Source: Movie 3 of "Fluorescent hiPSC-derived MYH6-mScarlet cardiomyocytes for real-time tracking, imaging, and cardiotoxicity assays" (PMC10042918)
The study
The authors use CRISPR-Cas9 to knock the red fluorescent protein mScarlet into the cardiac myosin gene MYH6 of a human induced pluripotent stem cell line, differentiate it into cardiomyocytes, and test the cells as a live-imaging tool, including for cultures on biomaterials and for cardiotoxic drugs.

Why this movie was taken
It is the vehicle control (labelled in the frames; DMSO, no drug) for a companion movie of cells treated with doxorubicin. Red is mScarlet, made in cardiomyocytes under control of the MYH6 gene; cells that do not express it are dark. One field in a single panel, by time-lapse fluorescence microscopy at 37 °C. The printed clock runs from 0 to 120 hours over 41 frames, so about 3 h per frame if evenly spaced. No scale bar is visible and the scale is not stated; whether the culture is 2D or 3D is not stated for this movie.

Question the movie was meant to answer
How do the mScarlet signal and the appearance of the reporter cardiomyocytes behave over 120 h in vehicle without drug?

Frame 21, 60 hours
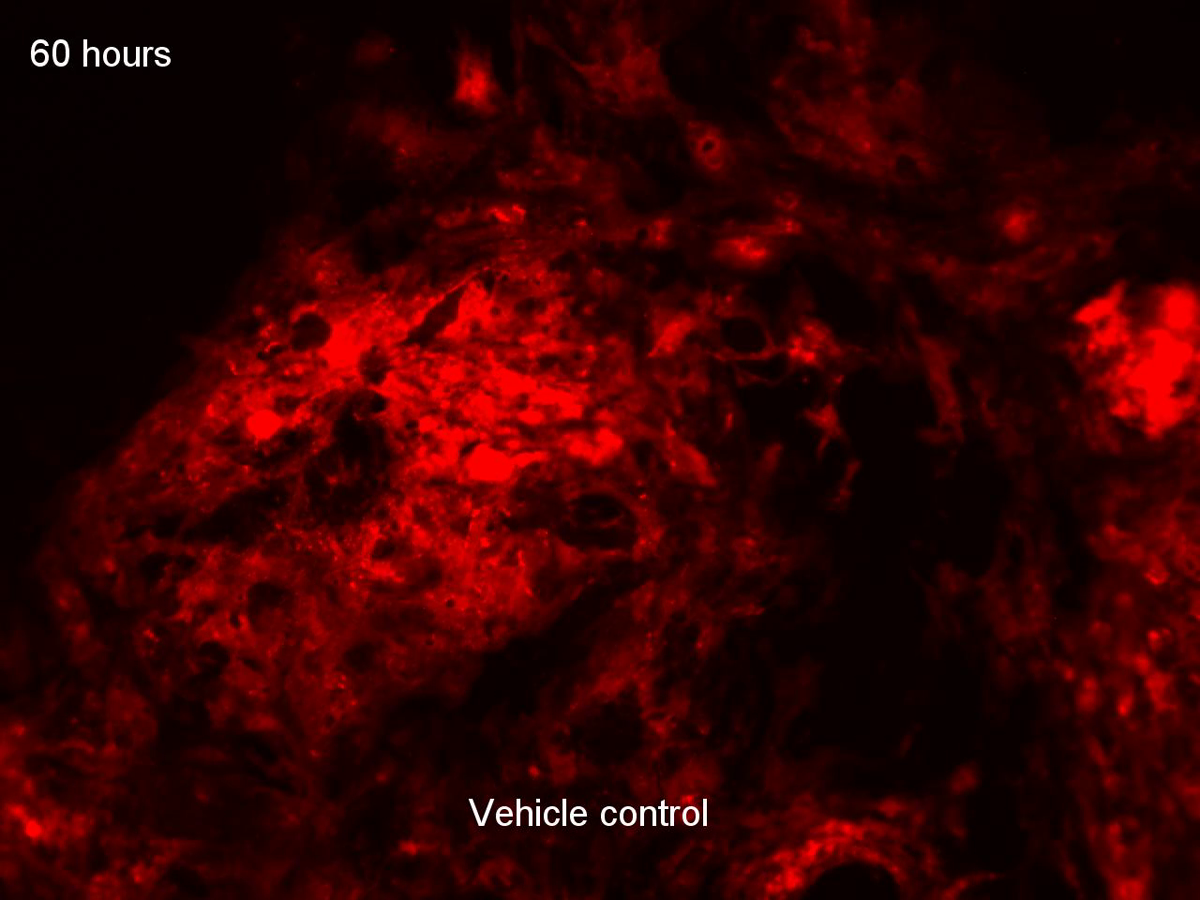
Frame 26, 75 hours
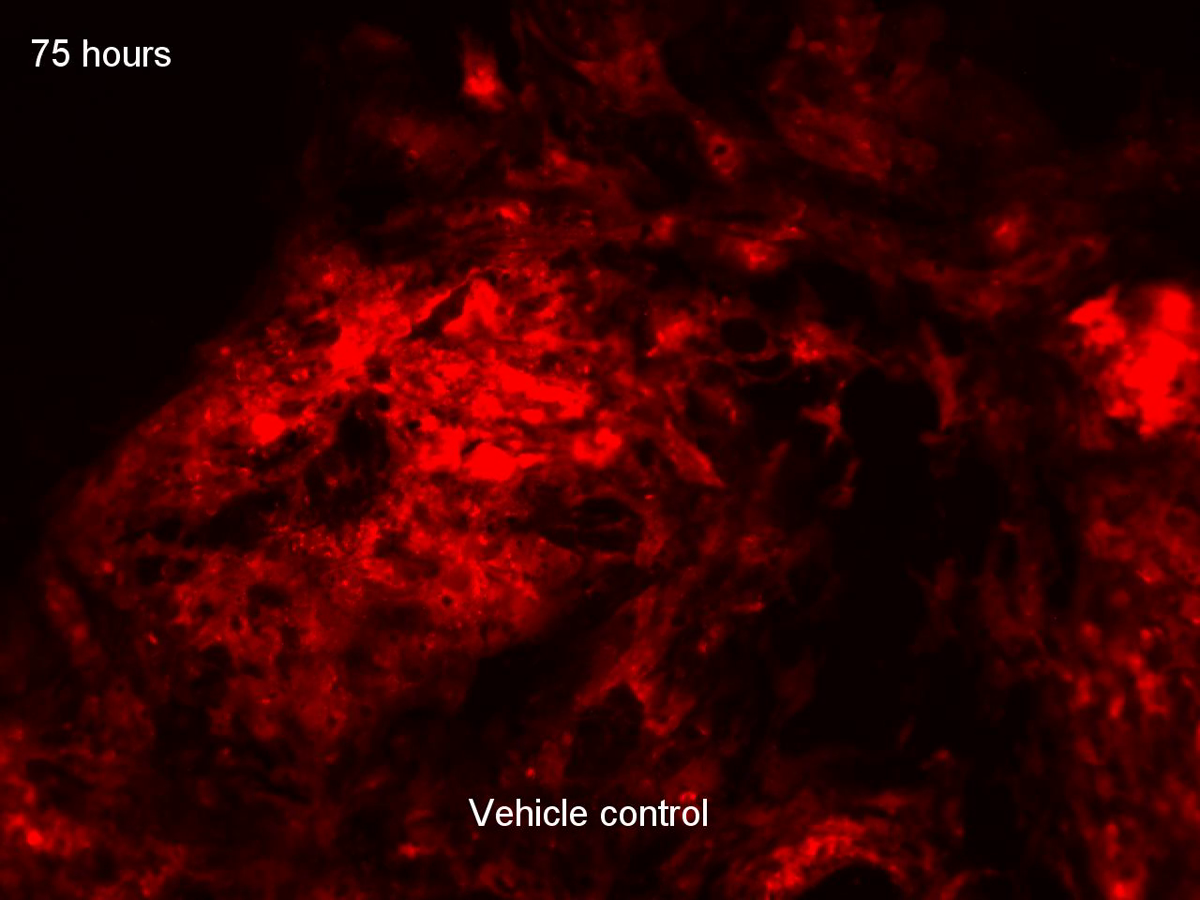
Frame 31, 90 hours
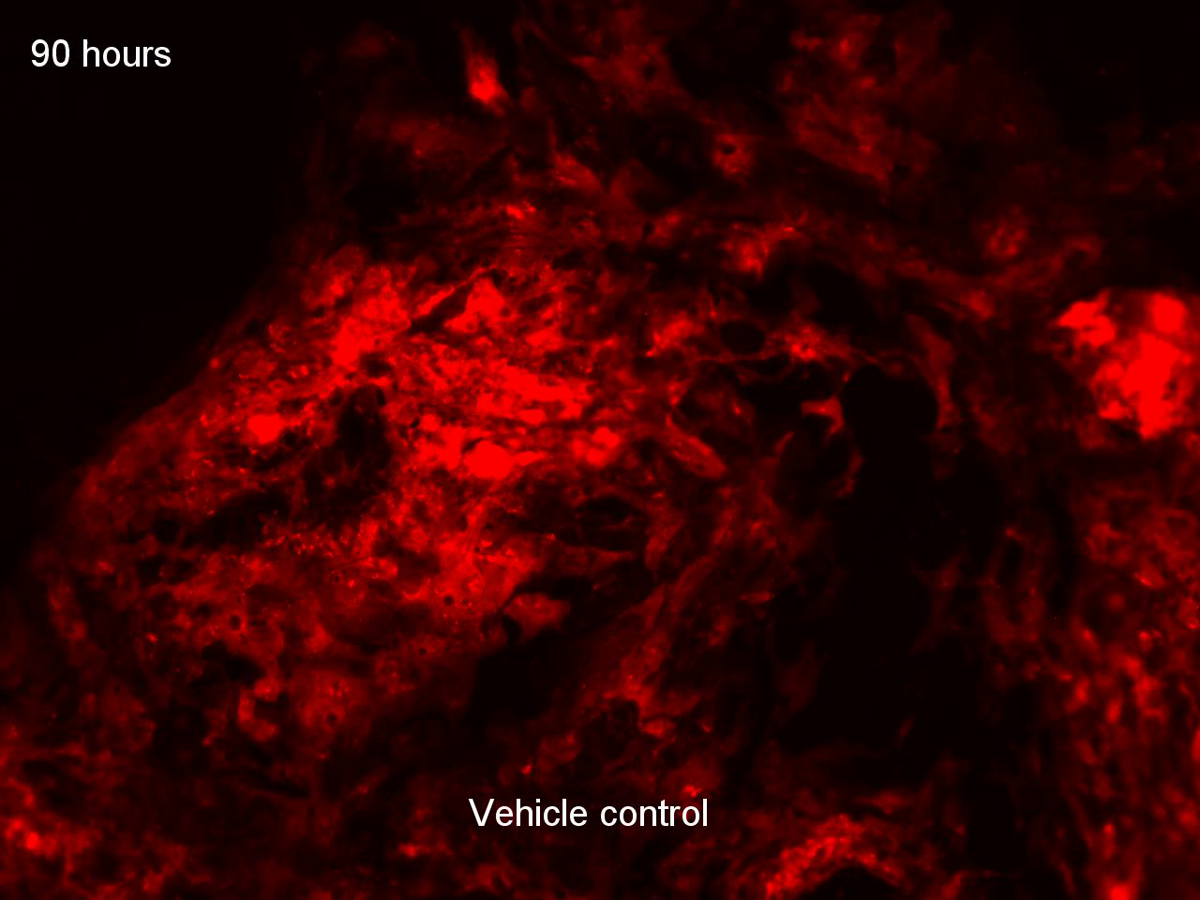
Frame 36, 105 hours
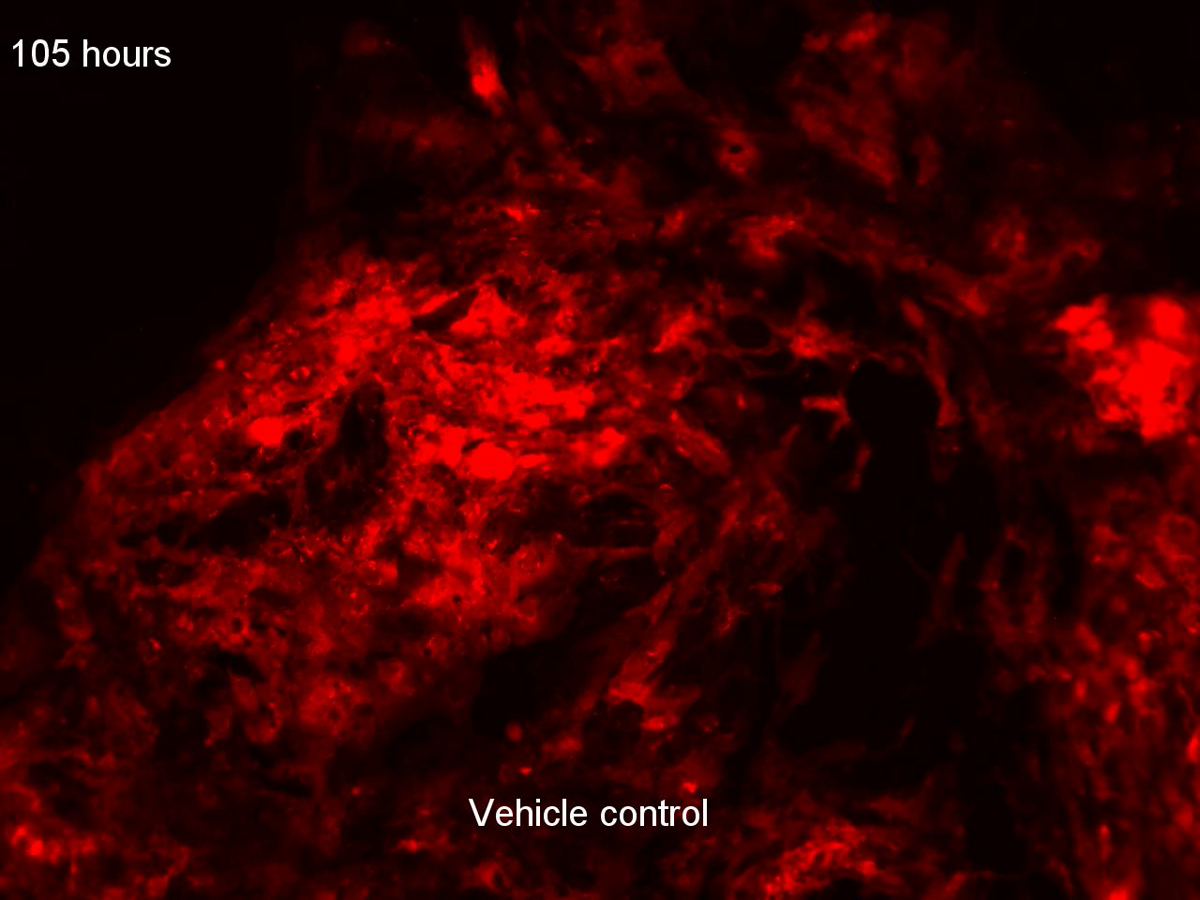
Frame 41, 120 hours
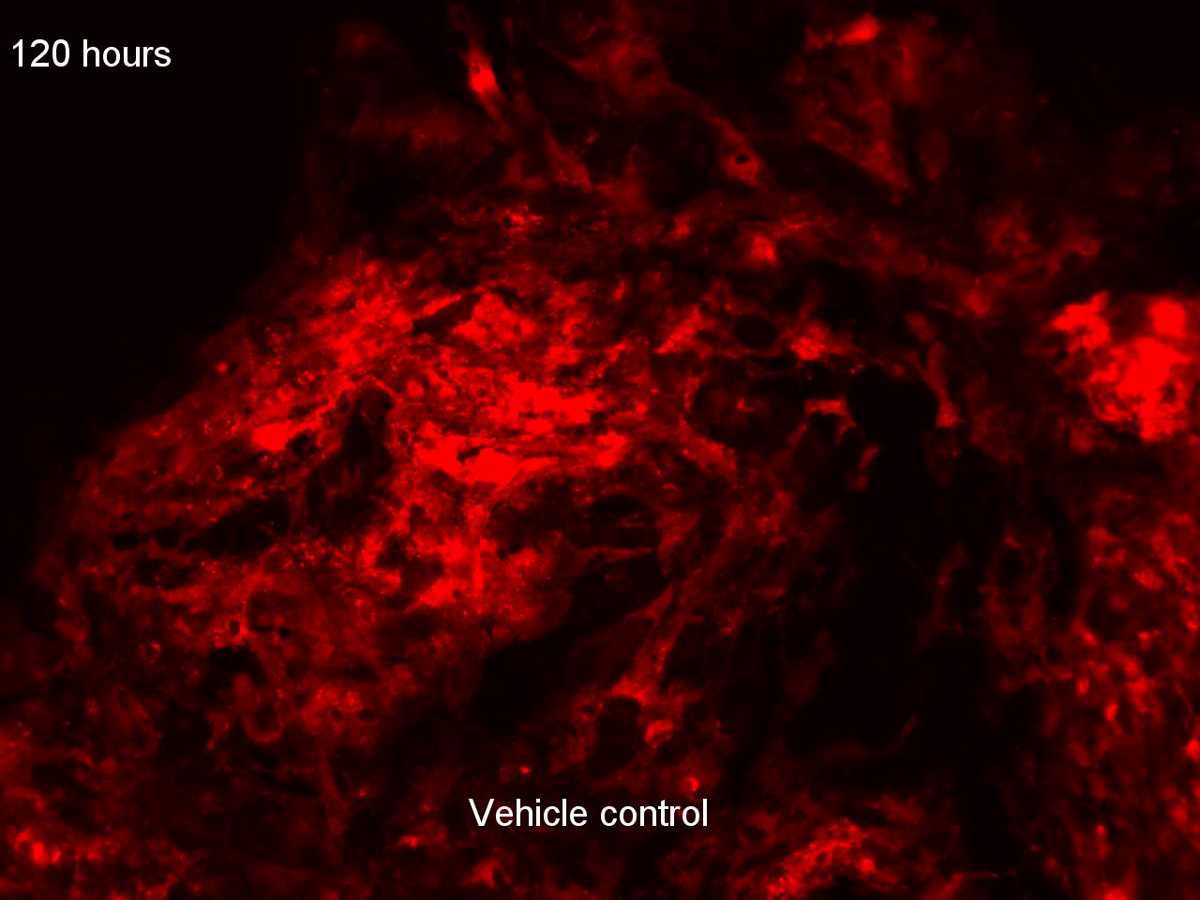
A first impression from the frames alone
A patch of reporter cells abruptly recoils, becomes spiky, then respreads and rejoins the sheet without drug. Seen: the edge is smooth at 78 h. At 81 h a polygonal bright patch has a notch on its free side and a small dark slit on its tissue side. At 84-87 h it is a compact spiky body behind a dark gap. It is broader and dimmer at 90 h, fan-like and streaked at 96 h, and merged with the sheet by about 102 h. This is much faster than the other remodelling. Established: adherent cells under tension can recoil when adhesions fail, leaving retraction spikes, and can then respread. Inference: the slits on both sides at 81 h suggest the patch lost its junctions and its edge anchorage nearly together, and a whole multicellular contraction was reversed over about 20 h. A focal hypercontracture with recovery is an alternative. In a drug assay a snapshot at 84 h could be scored as injury.

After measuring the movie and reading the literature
Recoiling heart cell may be a dividing cell
In one film of untreated human heart-muscle cells, a cell that seems to tear loose, turn spiky and settle back may be dividing, because it becomes two bodies within about three hours, and one other cell in the same film does so more clearly, but no nuclei were imaged to prove it.

What would decide this, a nuclear or chromatin signal at short intervals, does not exist for this movie. A split test I could run gave a mixed answer: the second event passes it, the reported event does not.

The first reader saw a patch at the edge of the cardiomyocyte mound pull in, turn spiky and settle back without drug. That is in the pixels. The edge is smooth at 78 h, polygonal at 81 h, compact and spiky at 84-87 h, and spread again by 96-102 h. It makes the largest block changes analysed, without field shift or focus loss. The gap beside it falls to background and refills. From 87 to 96 h the detached body doubles in area with its summed signal nearly constant, so it respread.

The cause is inference. The reader proposed that junctions and edge anchorage failed nearly together and that a whole multicellular contraction was reversed. The tissue-side slit is already there at 78 h, before the free edge moves. Nor did the patch return as one: a single brightened component of 1074 px becomes two, 325 and 755 px, one joining the mound and one respreading.

One other event in the same field is cleaner. At (257,692) a single body at 87 h becomes two at 90 h, sharing signal about 58:42, and they separate and spread. The conserved total falls from 97% to 69% as the threshold rises, so conservation is only loosely shown. In the strict split test 2 of 121 candidates pass, this event clearly and one mound site marginally.

One body becoming two that respread suggests division. It is plausible here: 5.1% of 570 hiPSC-cardiomyocytes divided in 72 h elsewhere (PMC9081338), and M-phase ones roll up (PMC8880351). Against it for the reported event: a spiky shape, an early slit, unequal parts (27:73, with mound overlap) and the failed test. Spikes do not discriminate, since cells losing adhesion leave retraction fibres too (PMC10165398). I put division at about 58% for the reported event and 70% for the second; recoil and tearing of a small patch stays at about 30%.

Of 3 other movies opened, none shows a clear repeat, a weak negative in sparse or dying fields. The paper uses this movie as a brightness control; I found no mention of the event in the text read or Figs 2, 5 and 7, and Fig S5 could be read only as a caption. Division of these cells is known, so interest is low.

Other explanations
1. De-adhesion and recoil of a tense cell or a patch of about two cells, tearing in two and respreading (nearest to the first reader), about 30% for event 1. For: polygonal edge, spikes, exposed gap, slit from 78 h, unequal parts, event 1 failing the strict split test. Against: both events end as two bodies, and the reader's simultaneous loss of anchorage is contradicted by the 78 h slit. Recoil of the surroundings is untested: optical flow did not follow the event itself, so its small values elsewhere carry no weight.

2. Focal hypercontracture with recovery, about 6%. For: compact and bright. Against: two separating bodies. Untested: no calcium channel.

3. Death and replacement by neighbours, about 3%. Against: the detached body is followed in consecutive frames while its area doubles at constant signal. No death marker.

4. Depth or focus artefact, about 3%. Against: surroundings stay sharp, the gap drops to background and refills, no field shift. No z-stack, so a tilted body is not formally excluded.

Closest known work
Nearest, opened: PMC8880351 (targeted passages). Time-lapse every 5 min of hiPSC-cardiomyocytes; M-phase cells roll up, disassemble sarcomeres and give two daughters. Same: compaction, then two cells. Differs: CHIR99021-stimulated, nuclear morphology followed, sarcomeres not traced live.

PMC9081338 (opened, targeted passages): 5.1% of 570 hiPSC-cardiomyocytes divided in 72 h; rounding named as a mitotic feature. Differs: nuclear cell-cycle reporter.

PMC10165398 (opened, targeted passages): HeLa cells losing adhesion round up, leave retraction fibres and can respread, superficially like mitosis. Supports rival 1 as much as division; enzyme-triggered.

PMC4467976 and PMC7614879 (search abstracts only): sarcomere disassembly in rat cardiomyocyte mitosis; mitotic rounding and respreading.

Left as new: only that two such events are visible in a myosin reporter in this vehicle control; no new biology is claimed.

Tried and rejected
- Strict split test: passes the second event and one marginal mound site, 2 of 121 candidates; the reported event fails. My first draft rated division higher (70% and 80%); lowered for this, the 27:73 share and the threshold-dependent conservation.
- Transient-brightening detector: it also flags drifting bright cells, and those viewed were not recoil events, so its counts are not event counts.
- Blob scan: 245 hits dominated by slow drift; no division rate is given.
- Optical flow failed to follow the event; not used.
- A round object at (520,747), frames 35-38, fades without a visible split; unexplained.
- A spread cell in the sparse control changes shape without compacting and splitting.
- A shared trigger for the two events, such as a medium change, is not testable with n = 2.

